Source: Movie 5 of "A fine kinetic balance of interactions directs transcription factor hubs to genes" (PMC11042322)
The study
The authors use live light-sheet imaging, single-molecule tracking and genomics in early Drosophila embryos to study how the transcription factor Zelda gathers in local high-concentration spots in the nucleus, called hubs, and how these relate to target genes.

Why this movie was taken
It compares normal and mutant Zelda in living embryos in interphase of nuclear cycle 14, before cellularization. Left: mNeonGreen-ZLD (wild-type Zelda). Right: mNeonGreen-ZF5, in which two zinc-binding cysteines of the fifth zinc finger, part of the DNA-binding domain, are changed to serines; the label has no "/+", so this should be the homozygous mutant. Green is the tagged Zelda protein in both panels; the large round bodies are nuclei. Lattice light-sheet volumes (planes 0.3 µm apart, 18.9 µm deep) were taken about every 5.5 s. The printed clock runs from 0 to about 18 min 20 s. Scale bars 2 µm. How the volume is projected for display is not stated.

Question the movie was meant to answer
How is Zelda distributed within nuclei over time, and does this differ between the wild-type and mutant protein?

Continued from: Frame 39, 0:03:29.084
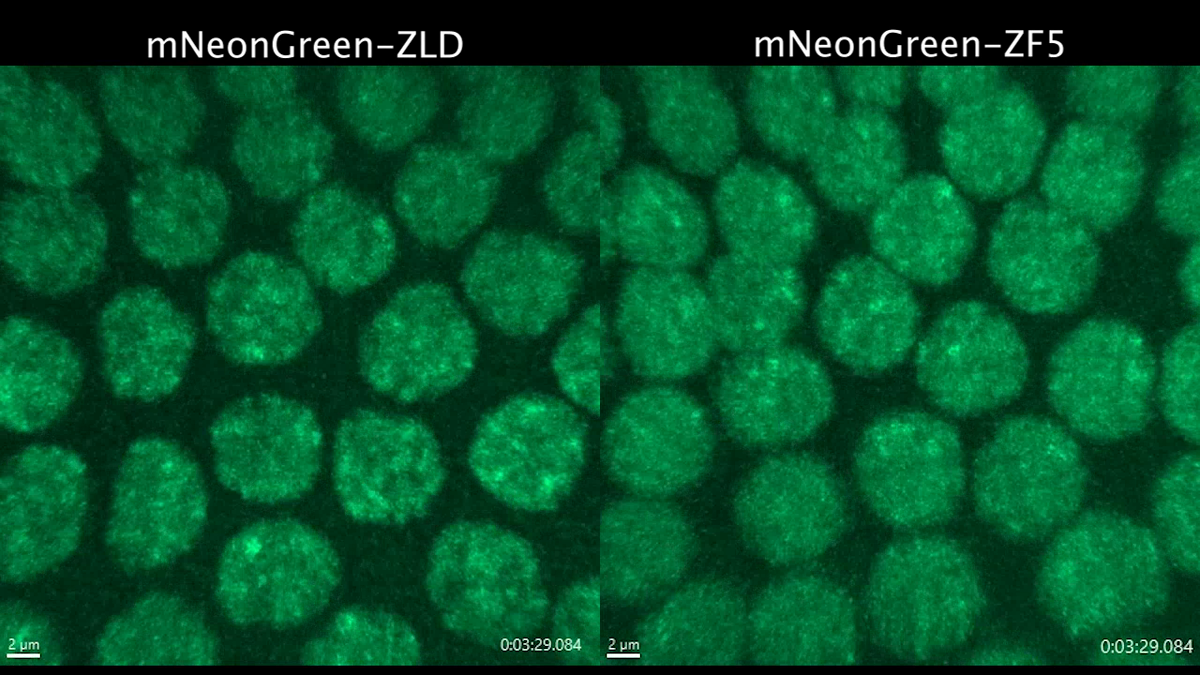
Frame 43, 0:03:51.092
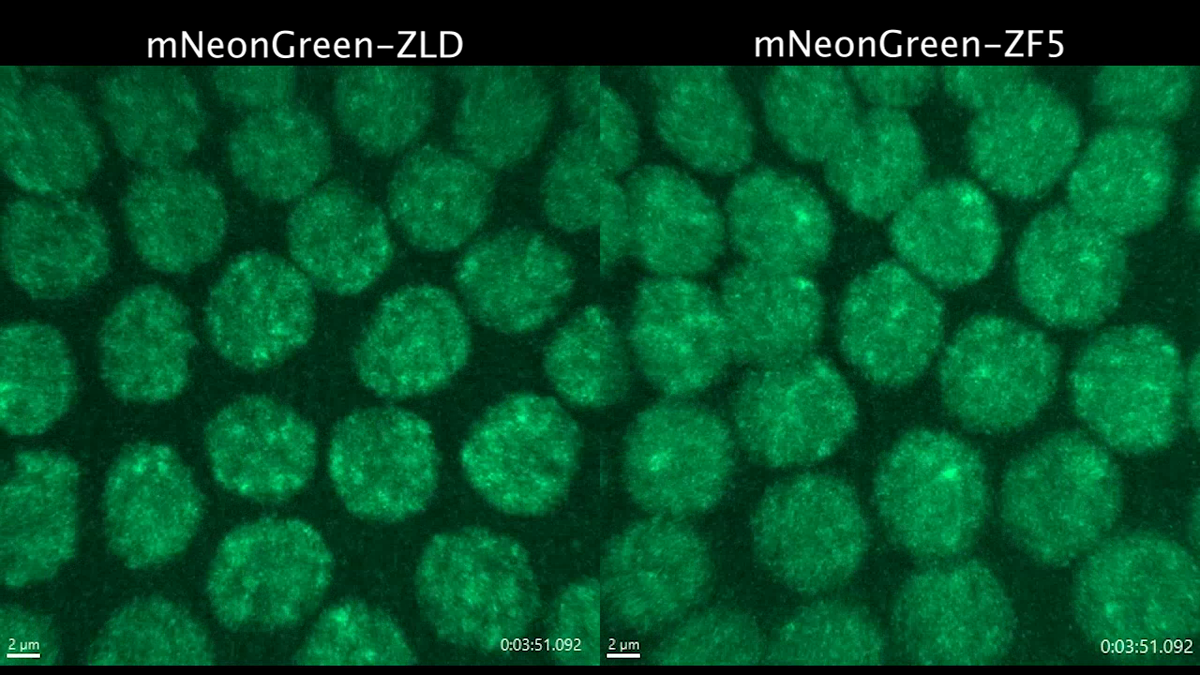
Mutant ZF5 is gathering repeatedly in one or two places per nucleus instead of in many. One nucleus keeps a patch at the same edge for all 22 s: it becomes compact and bright, weakens about 5 s later, then recovers beside a short-lived interior focus. Its neighbour holds an interior accumulation that changes from a focus to a streak, and another nucleus ends with a bright streak on the side where patches appeared before. Recovery at one site suggests molecules exchange while something local, chromatin or partner proteins, keeps gathering them. Several of these patches lie on the same side of their nuclei, perhaps because chromosomes are similarly oriented, though viewing geometry could contribute.

Wild-type Zelda remains finely clumped through most nuclei. Its compact focus was lost within about 5 s, and the brightest nucleus formed a dense patch that later dispersed into smaller foci. The mutation thus probably reduces the number of binding sites occupied more than the lifetime of every accumulation.

Flow carries ZF5 nuclei about 1-2 µm; wild-type nuclei hardly move.

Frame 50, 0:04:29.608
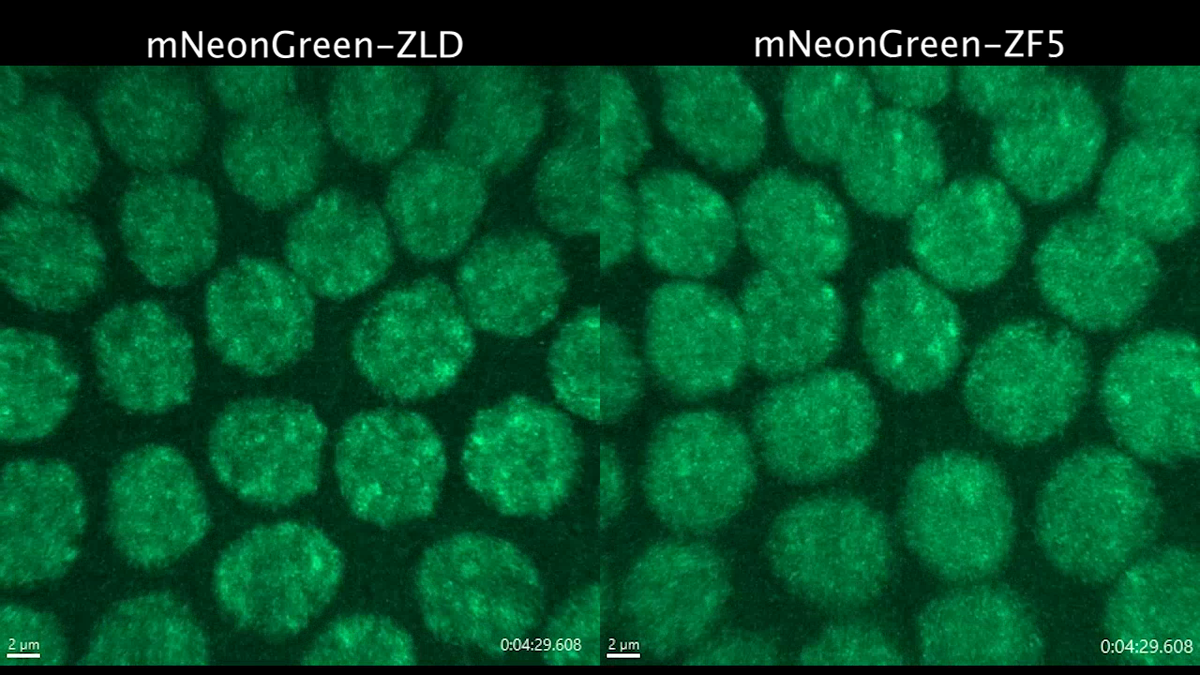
Mutant ZF5 can occupy more sites per nucleus than I suggested. One nucleus begins nearly even, gathers protein into a compact interior focus that holds for about 16 s, fades, and ends with several interior and edge foci. Another keeps an accumulation beside the same edge through most of the interval, first a patch or streak, then a compact focus. Others are short-lived: the bright streak of the last note condenses into a focus within about 5 s, then disperses. Such varied lifetimes suggest several modest binding sites or partner-protein contacts that gather exchanging molecules, although rotation may contribute.

Wild-type Zelda still clumps through most nuclei, rearranging while they drift under about 1 µm, so the mutant's difference remains one of how many nuclei accumulate it and how often.

Cytoplasmic flow slows in the ZF5 embryo, to roughly 1-2 µm in 38 s. Its overlapping nuclei in the lagging rows now part or merely touch, so they had not fused; they probably lay at different depths.

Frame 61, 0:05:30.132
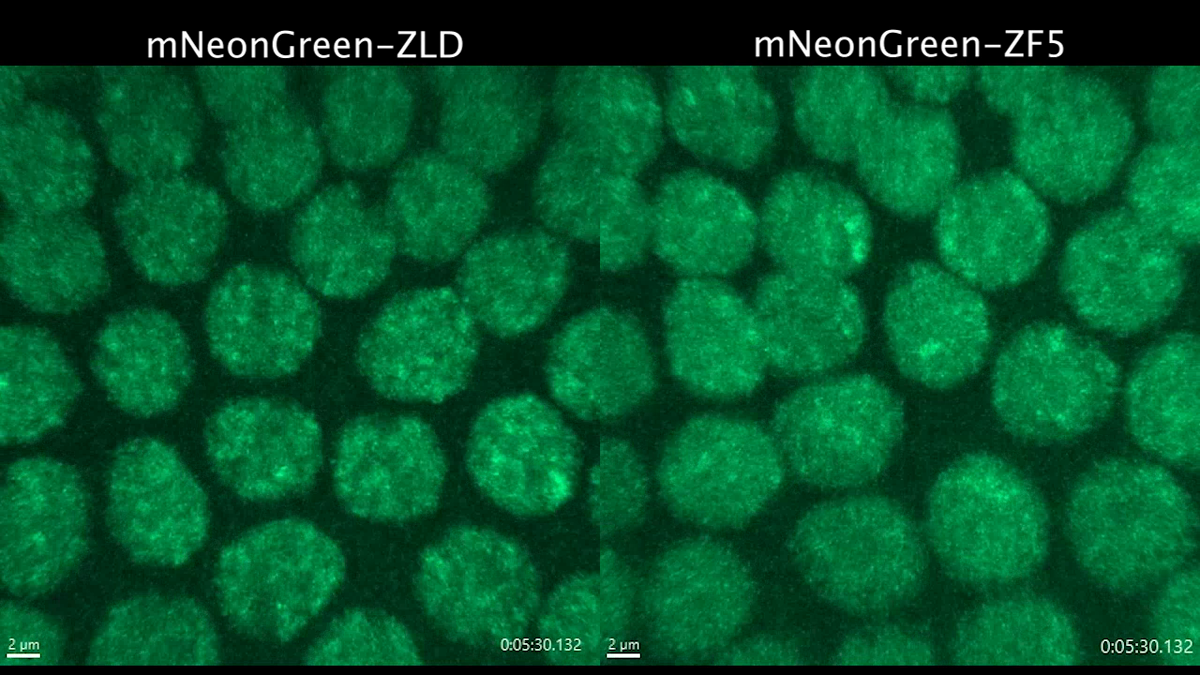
Mutant ZF5 sustains its longest unbroken accumulation so far. The nucleus that had several interior and edge foci loses the edge ones within about 11 s, but a focus low in its interior is present at every time point across the full 60 s. It waxes and wanes, bright about 16 s in, weaker for some 10 s, bright again near 40-50 s, then broader, while the nucleus travels about 1.5 µm. Wild-type Zelda molecules stay bound for only about 5 s on average (PMC6307861), and a weakened mutant probably no longer, so this site must keep recruiting replacements, probably through residual DNA binding or protein partners. One or two conspicuous sites per nucleus could also be a nuclear body, such as the histone locus body, but only a marker could tell. Not every site lasts: the neighbour's interior focus disappears within about 20 s, before a different patch forms near its edge. Another mutant nucleus builds a bright double patch at its edge over the final 10 s or so.

Wild-type Zelda still forms shifting clumps in most nuclei, including a dense edge patch in the brightest.

Flow carries ZF5 nuclei only about 1-1.7 µm, so it is still slowing. Mutant nuclei keep widening, to about 7 µm, while wild-type nuclei have levelled off near 6.9 µm.

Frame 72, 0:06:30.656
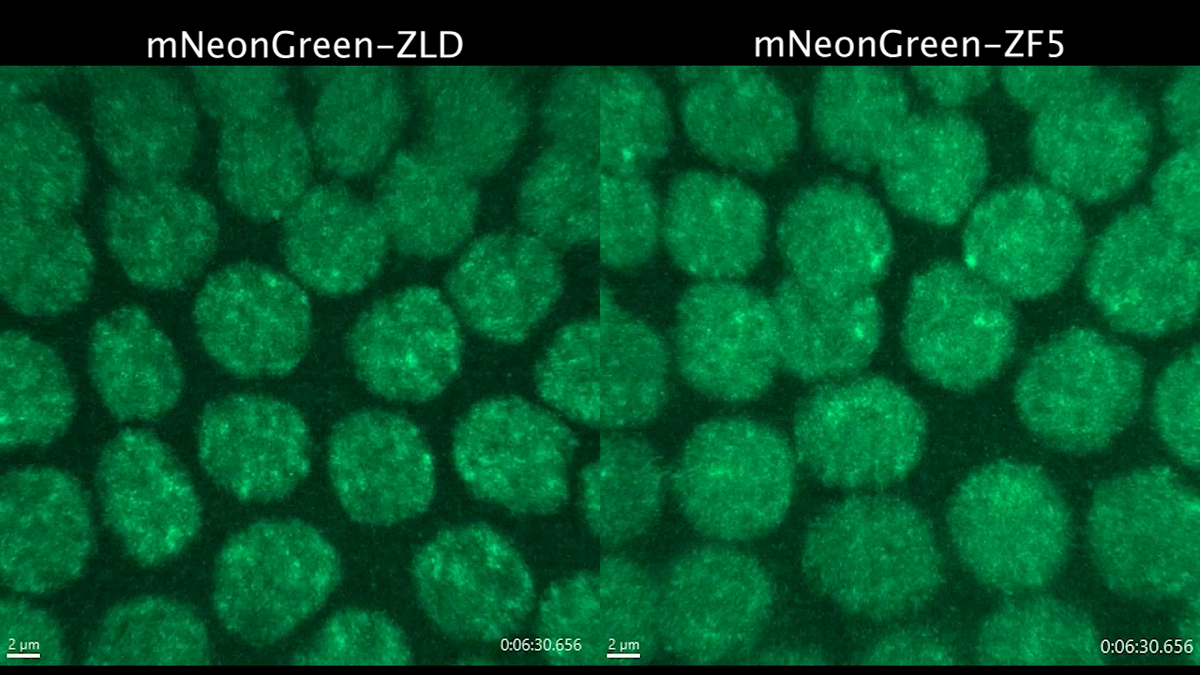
Mutant ZF5 keeps its longest-lived focus through almost all of another minute. The low interior focus is compact and bright in the first 10-20 s and is still there about 50 s in, so it has lasted nearly two minutes in all; it fades only in the last 5-10 s, too briefly to say that gathering has stopped. A second focus appears higher in that nucleus partway through, weakens, and is bright at the end. Staying this long while individual molecules exchange requires continual recruitment, through residual DNA binding, protein partners or a nuclear body; rotation could also account for the fading.

In the neighbouring nucleus, mutant protein is first densest at one edge and then at the opposite one, where a compact focus comes and goes over the last 35 s or so. The bright double edge patch elsewhere had largely dispersed within about 11 s.

Wild-type Zelda keeps rearranging into many clumps per nucleus. The brightest nucleus loses the dense patch at its edge early on, but weaker patches return to the same edge, so wild-type protein also revisits sites. Flow stays slow, carrying most ZF5 nuclei 1-2 µm and wild-type nuclei under about 1 µm.

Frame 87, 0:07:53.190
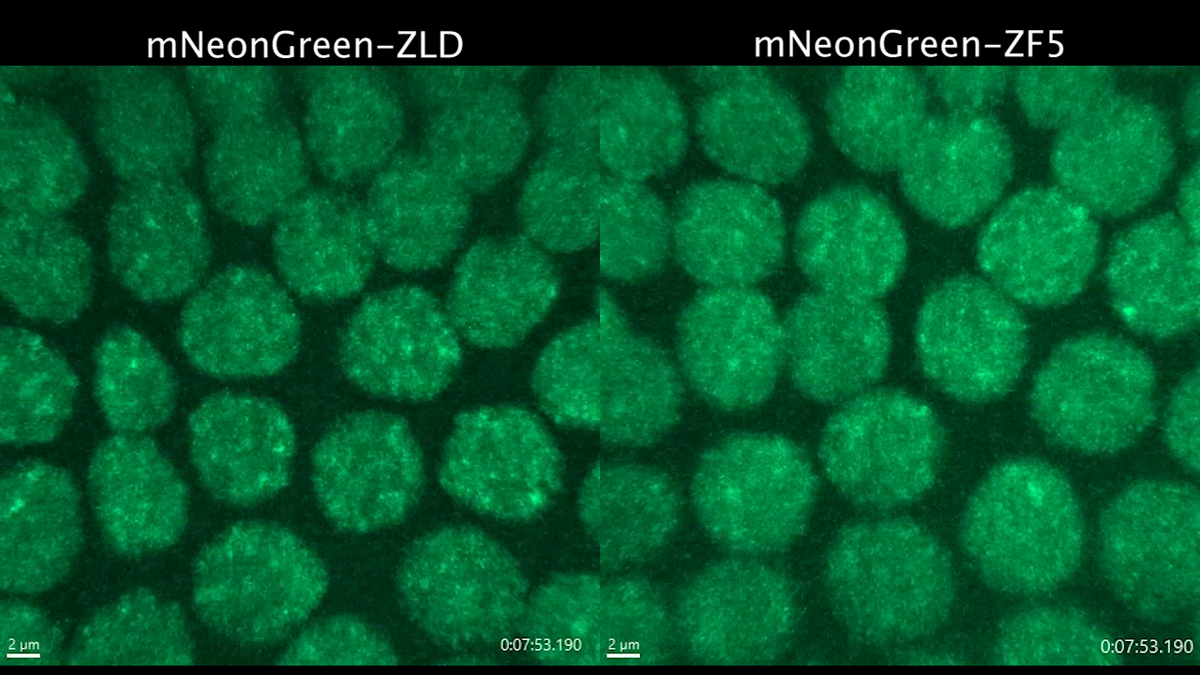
Mutant ZF5 keeps regathering at the same interior site. The low focus is visible again at the first time point, compact and bright about 11 s in, and present at most time points until about 44 s, when it is a bright streak near the edge. It is indistinct 5-10 s later, and only weak patches show there afterward. Dips of one or two time points are therefore normal for this site, as expected if it weakens and recovers while molecules exchange, although rotation could hide it.

A nucleus in the lagging rows behaves similarly, with protein along one edge fading and brightening for about 75 s before becoming indistinct. The compact edge focus in another nucleus is gone within 16 s, while a different nucleus ends with a new one. Favoured chromatin or partner proteins could produce this mixture of recurrent and brief gathering.

Wild-type Zelda keeps many clumps per nucleus. One nucleus gathers a bright central patch at about 38 s that disperses within 16 s. The brightest nucleus, in contrast, regathers Zelda at the edge it used earlier, and the focus there is present at most time points of the last 45 s. Both proteins thus show brief and recurrent sites.

Flow remains slow, carrying ZF5 nuclei about 1-1.6 µm in 82 s and wild-type nuclei up to about 1 µm. One wild-type nucleus narrows slightly, to about 5.5 µm, while most others keep their size.

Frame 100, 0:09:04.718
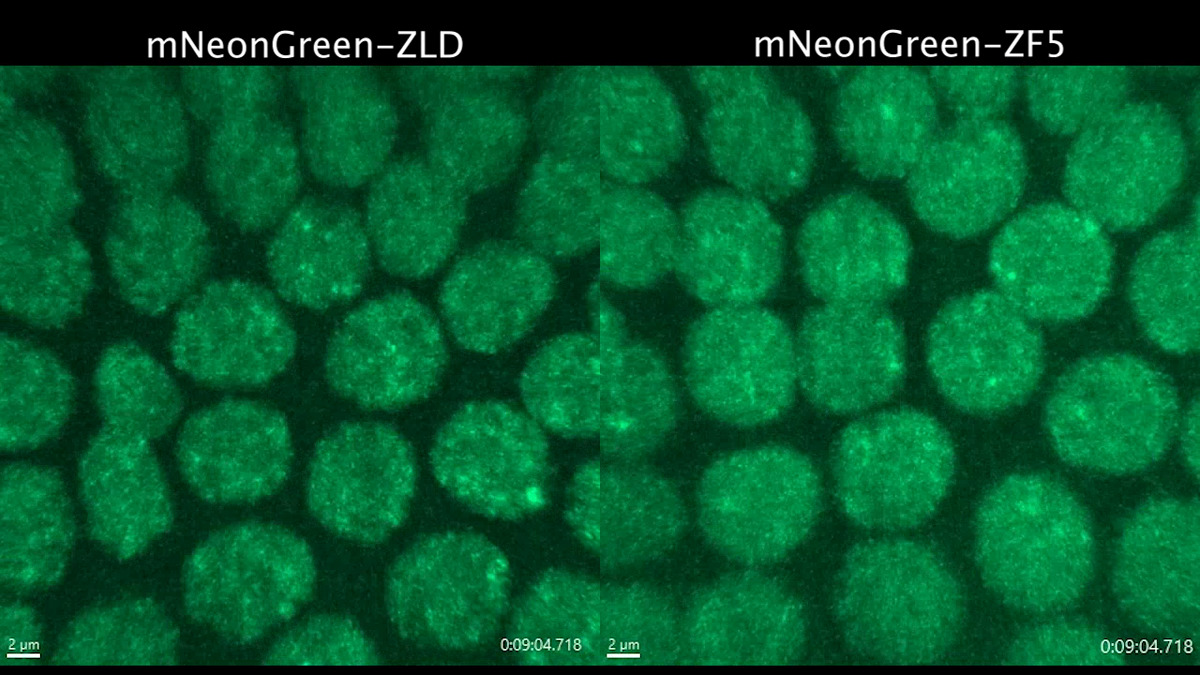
Mutant ZF5 regathers at similar sites in several nuclei at once. One nucleus that is nearly even at first builds a low interior focus about 33 s in, holds it for the remaining 38 s, and briefly adds several more foci before keeping mainly that one. Its neighbour's interior focus appears at the same time, becomes indistinct after about 20 s, then returns as a weaker patch. A lagging-row nucleus likewise keeps returning to one edge over about 50 s. Residual DNA binding or protein partners could repeatedly recruit exchanging molecules there, though rotation remains possible. The new edge focus from the last note was gone within 11 s.

Wild-type Zelda still clumps more widely. Its brightest nucleus repeatedly forms a patch at the same edge, weakening midway and ending as the most compact, intense focus there so far, so favoured sites recur with either protein.

Flow stays slow: ZF5 nuclei move about 1-1.7 µm, and wild-type nuclei up to about 1 µm.

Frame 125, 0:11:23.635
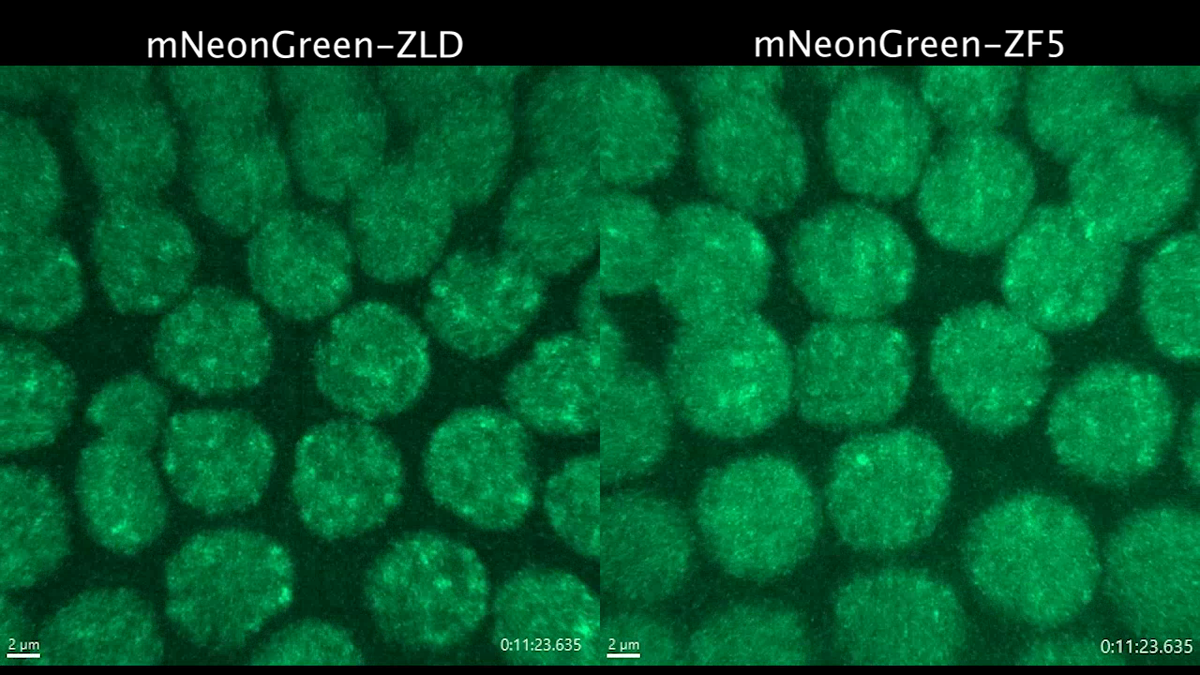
Mutant ZF5 keeps regathering in the same regions of some nuclei without building a stable pattern. In one nucleus, a pair of interior foci sharpens about 45 s in, spreads into weaker patches and a streak, returns about 70 s later, and ends as a broader low patch. Its lower neighbour returns repeatedly to its upper side and ends with a compact focus there. Local chromatin or partner proteins probably recruit exchanging ZF5 molecules, although rotation or unseen loss between samples could contribute. Two other mutant nuclei lose their patches and end nearly smooth.

Wild-type Zelda accumulates in more places per nucleus, about twice as many bright spots as ZF5, and it too has a lasting site. In the brightest nucleus the intense edge focus fades for 5-20 s at a time but returns at the same edge again and again through the interval. Several neighbours end with clear dense patches and dim gaps, consistent with occupancy at many sites.

One wild-type nucleus shrinks from about 5.3 to 4.3 µm while its Zelda signal stays well above the cytoplasm; it may be sinking from the cortex.

Wild-type nuclei now drift about 0.8-1.4 µm, much like ZF5 nuclei (about 0.6-1.4 µm). This convergence supports timing or region, rather than the mutation, as the cause of the earlier flow difference.

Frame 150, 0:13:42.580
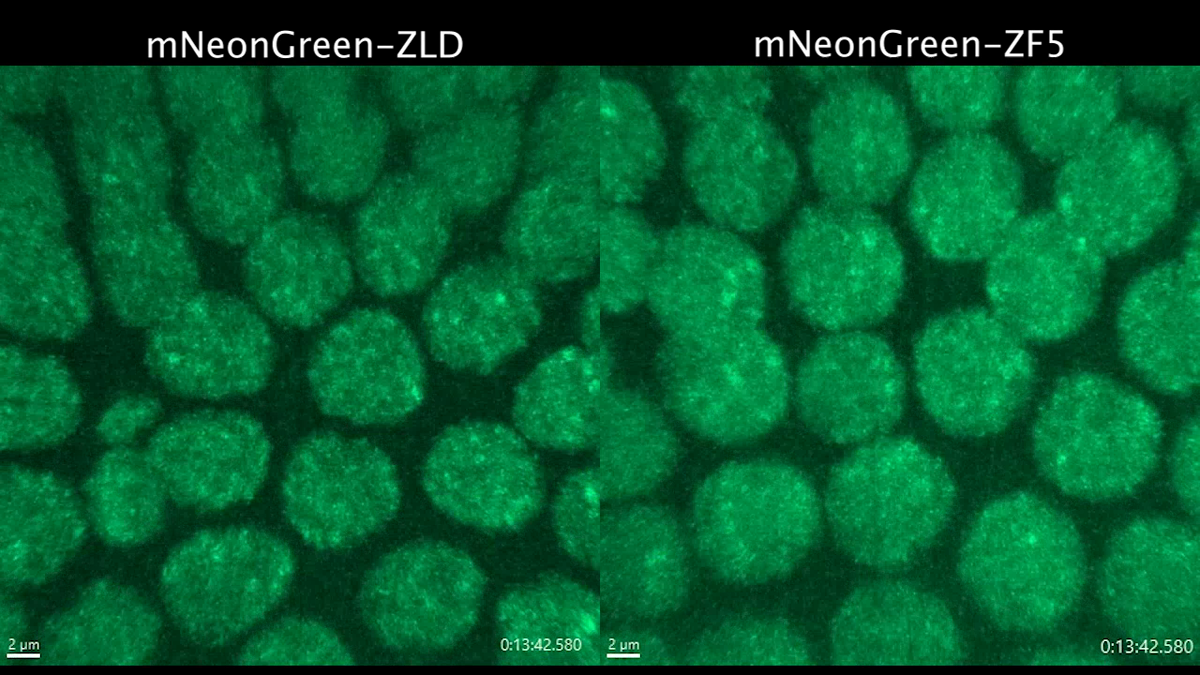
Some wild-type nuclei are changing shape or depth. Several become slightly more oval (length to width about 1.2, against 1.1 early on), while ZF5 nuclei stay rounder, and the already overlapping rows at one side of the field blend into continuous columns. In cycle 14, nuclei are known to elongate perpendicular to the surface, so tilted elongating nuclei could give this view, though position on the curved embryo could too. One small nucleus continues to shrink, from about 4.3 to 3 µm, and its neighbour shrinks less. Its Zelda level does not fall as its outline narrows, which fits a nucleus sinking from the cortex and leaving the imaged volume, as damaged nuclei can, better than one losing its Zelda; true shrinkage remains possible.

Wild-type Zelda keeps many clumps throughout. Their contrast flickers from one time point to the next, and the formerly brightest nucleus happens to look smoother at the last one, but the average nuclear level of Zelda is unchanged.

ZF5 still gathers at favoured edges. One nucleus keeps its focus about 45 s, then shows several nearby before losing them. Another's low patch gives way to a streak at its side within about 22 s, then weakens. A nucleus in the lagging rows repeatedly gathers ZF5 along one edge over the final 75 s or so. Residual binding or partner proteins remain likely; rotation remains possible.

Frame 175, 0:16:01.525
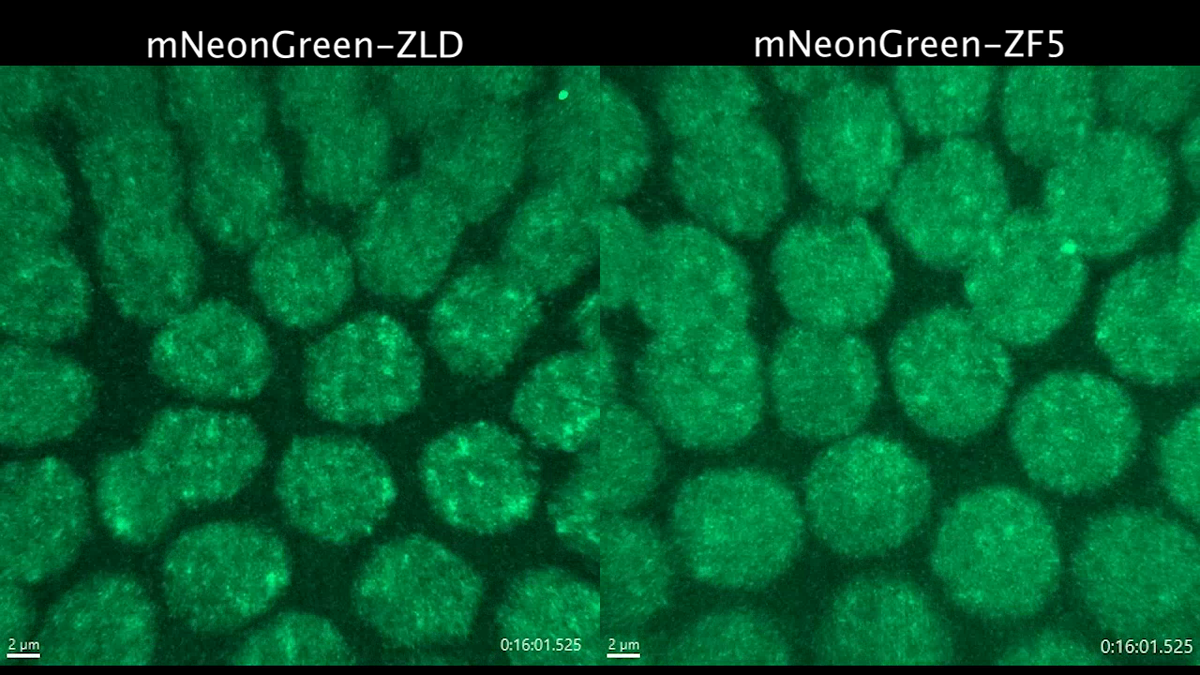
Wild-type Zelda stays densely clumped. About 22-45 s in, several nuclei show dense foci between dim gaps, and some finish with bright patches near their edges, while the average nuclear level holds steady; exchange on chromatin is therefore redistributing Zelda rather than adding to it. Oval nuclei stay oval. The shrinking nucleus vanishes within about 70 s, while its neighbour remains. It probably sank or left the imaged volume, with no sign of it breaking up.

Mutant ZF5 still forms scattered accumulations. Two neighbours have edge foci at about 45 s: one keeps a weaker version for another 30 s or so, while the other's persists about 28 s before losing its compact form. A third gathers ZF5 repeatedly at one edge: a bright focus there at about 60-72 s fades, returns at about 90-100 s, and shows again at the end where the nucleus meets its neighbour, so its owner is then uncertain. Most other mutant nuclei remain fine-grained, consistent with occupancy at fewer sites.

